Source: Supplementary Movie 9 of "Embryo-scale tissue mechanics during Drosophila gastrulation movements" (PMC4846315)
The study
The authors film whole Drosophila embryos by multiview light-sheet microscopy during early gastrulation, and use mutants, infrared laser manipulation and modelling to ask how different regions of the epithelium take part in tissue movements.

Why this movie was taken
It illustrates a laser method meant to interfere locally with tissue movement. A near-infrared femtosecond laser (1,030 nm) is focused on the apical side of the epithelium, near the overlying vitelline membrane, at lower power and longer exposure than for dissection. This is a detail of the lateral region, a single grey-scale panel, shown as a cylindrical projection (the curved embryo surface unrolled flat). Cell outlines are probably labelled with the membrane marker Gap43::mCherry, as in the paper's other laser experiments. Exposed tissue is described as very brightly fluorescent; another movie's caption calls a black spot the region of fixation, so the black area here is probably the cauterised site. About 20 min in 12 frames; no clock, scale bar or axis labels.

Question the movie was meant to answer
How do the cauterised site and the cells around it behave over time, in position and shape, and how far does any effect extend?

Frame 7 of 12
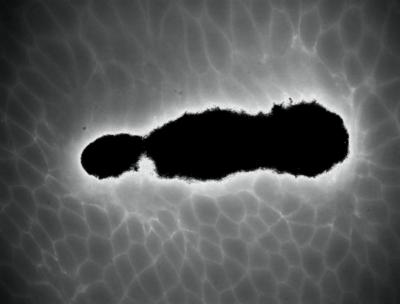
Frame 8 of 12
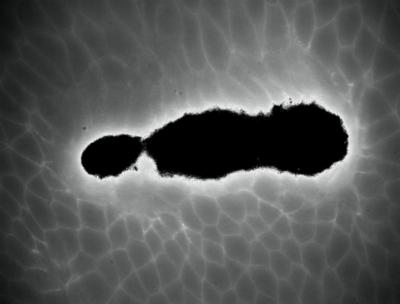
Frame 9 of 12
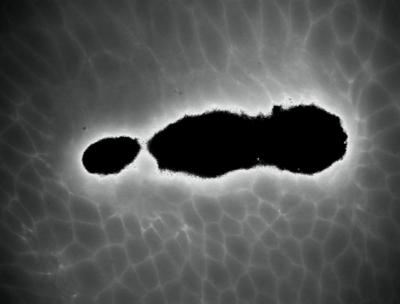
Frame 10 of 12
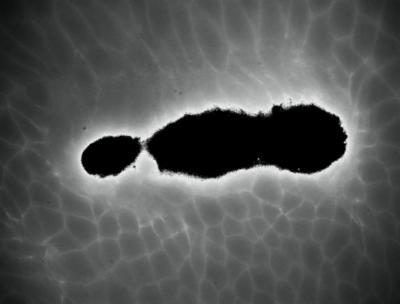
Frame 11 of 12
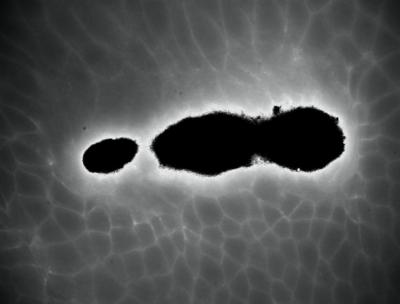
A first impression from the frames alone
Unusually wide, faint-edged apices appear where tissue turns around the held strip. Frames: from about frame 8, several cells here have apices much wider than those along the middle of the same flank, with dim outlines and bright kinks at some corners. No neighbour exchange is clear. Inference: the sheet may absorb the mismatch between held and moving tissue by stretching apices instead of intercalating. Established knowledge offers another explanation: if this flank is dorsal, amnioserosa precursors normally flatten from columnar to squamous during germband extension, so the flow could be carrying such cells into view. Rounding before division could also widen apices. The three predict different things: stretch should follow the local strain and appear only with a strip, amnioserosa identity should follow gene expression, and mitosis should bring spindles.

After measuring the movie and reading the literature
Wide cells are probably normal fold-edge cells
Wide, dim cells really do appear near one end of the laser-burned strip in one fly embryo, but similar widening beside the normal head furrow on three flanks with no burn means the burn need not be the cause.

The deciding test is missing: in this movie the crease and the strip's end lie so close together that distance from one predicts distance from the other (rho 0.87-0.93). What follows rests on comparison with other embryos.

The observation is real in this one embryo. In the lower-left corner median apical area rises from 456 to 670 px2, while the mid-flank stays near 400. Three of three cells followed with closed outlines grow, by 24-46%, though one later shrinks back to +12%. The widest cell is already large while entering the frame, and one "wide apex" is two cells whose common border has faded. So the corner mixes true widening, large cells carried in, and dimmed borders.

The bright kinks form one leaning line, with squeezed cells to its left and wide cells to its right. That suggests a fold. In Movie 10 the flank without a burn has broad, dim cells in rows next to the cephalic furrow, the normal crease behind the head. Cells beside the furrow widen on three of three unburned flanks in two embryos: 1.66-fold in Movie 10, and 1.60- and 1.70-fold in untreated Movie 1, against 1.06-1.12-fold far away. The main movie's 1.47-fold is no larger. Widening of this size therefore needs no strip. That is shown for these flanks only.

That the crease in the main movie is the cephalic furrow is an inference from cell stretch, lean and flow, and assumes anterior is left. Against it, the line's lean changes quickly and the line moves with the tissue. Head cells in Movie 1 also widen 1.3-fold, and away from the visible furrow Movie 10 shows only 1.27-fold. Another normal fold would explain the same cells.

A strip effect is not excluded. The burned flank of Movie 10 gives 1.41-fold with an interval from 0.93 to 1.67, so it decides nothing. Amnioserosa flattening and division fit less well but lack a marker test.

The paper's text and the figures I opened, including Suppl. Fig. 9, report average lateral and dorsal areas, not cells beside the furrow. Two recent papers I read in part describe the furrow's mechanics without this measurement. Mechanism is untested here. I score it low: probably normal fold-edge cells seen next to a strip. The same embryo's other flank, with a depth view, would settle it.

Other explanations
1. Another normal transverse fold, or a posterior fold if the image is flipped (about 15%). Same class of cause. For: moving, rotating line. Against: Movie 1's clear lateral fold with wide flanking cells is the cephalic furrow.
2. Strip-caused stretch (about 13% as main cause; a contribution cannot be excluded). For: widening lies in the steepest velocity gradient and correlates with distance from the strip tip in 3 of 4 frames. The burned flank of Movie 10 gives x1.41 with interval 0.93-1.67 (n=27/20), which neither shows nor excludes an effect. Against: widening of this size occurs on 3 of 3 flanks without a strip; the widest cell enters view already large.
3. Amnioserosa precursors flattening (about 7%). For: dorsal mean area rises late, about 23 to 29 um2, with wider spread (Suppl. Fig. 4b). Against: dorsal cells are elongated around the circumference (Suppl. Fig. 12); the kink line is unexplained. No marker to test it.
4. Mitotic rounding (about 5%). For: dividing cells can double apical area. Against: no daughter pairs seen; widening is gradual. No nuclear marker to test it.
5. Segmentation or faint-border merging as the whole cause: rejected. It explains one pair, but 3 of 3 closed-outline cells enlarge.

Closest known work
Nearest opened: PMC12527948 (passages read). Same: cephalic furrow in Gap43-mCherry embryos, initiator cells shorten and generate tension in the surrounding sheet, head-trunk strain-rate peak, cauterisation to the vitelline envelope. Different: no measured widening of wild-type furrow-side apices in the passages read, and its burn is on the germ band.
PMC12527943 (passages read): the furrow as a mechanical sink; apical expansion measured for dividing cells, not furrow-side cells.
PMC4636290 and PMC11081494 (openings only): ectoderm strained by a neighbouring invagination.
PMC4846315, the source (passages, figures, movies): same cells visible, not quantified.
Left as new: only the numbers for furrow-side widening; no new mechanism.

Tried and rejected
A slow block-matching script returned no output, replaced by template matching. Tracking values with leaks (C1 1,263 px2 in frame 9, Ppair 249 px2 in frame 8) are not used. Two movies with cauterised embryos are too coarse for single-cell areas; one has track overlays. My earlier claim that the burned flank of Movie 10 widens less than the unburned one is withdrawn: the bootstrap intervals overlap. Separating line from strip tip by correlation failed (collinear).

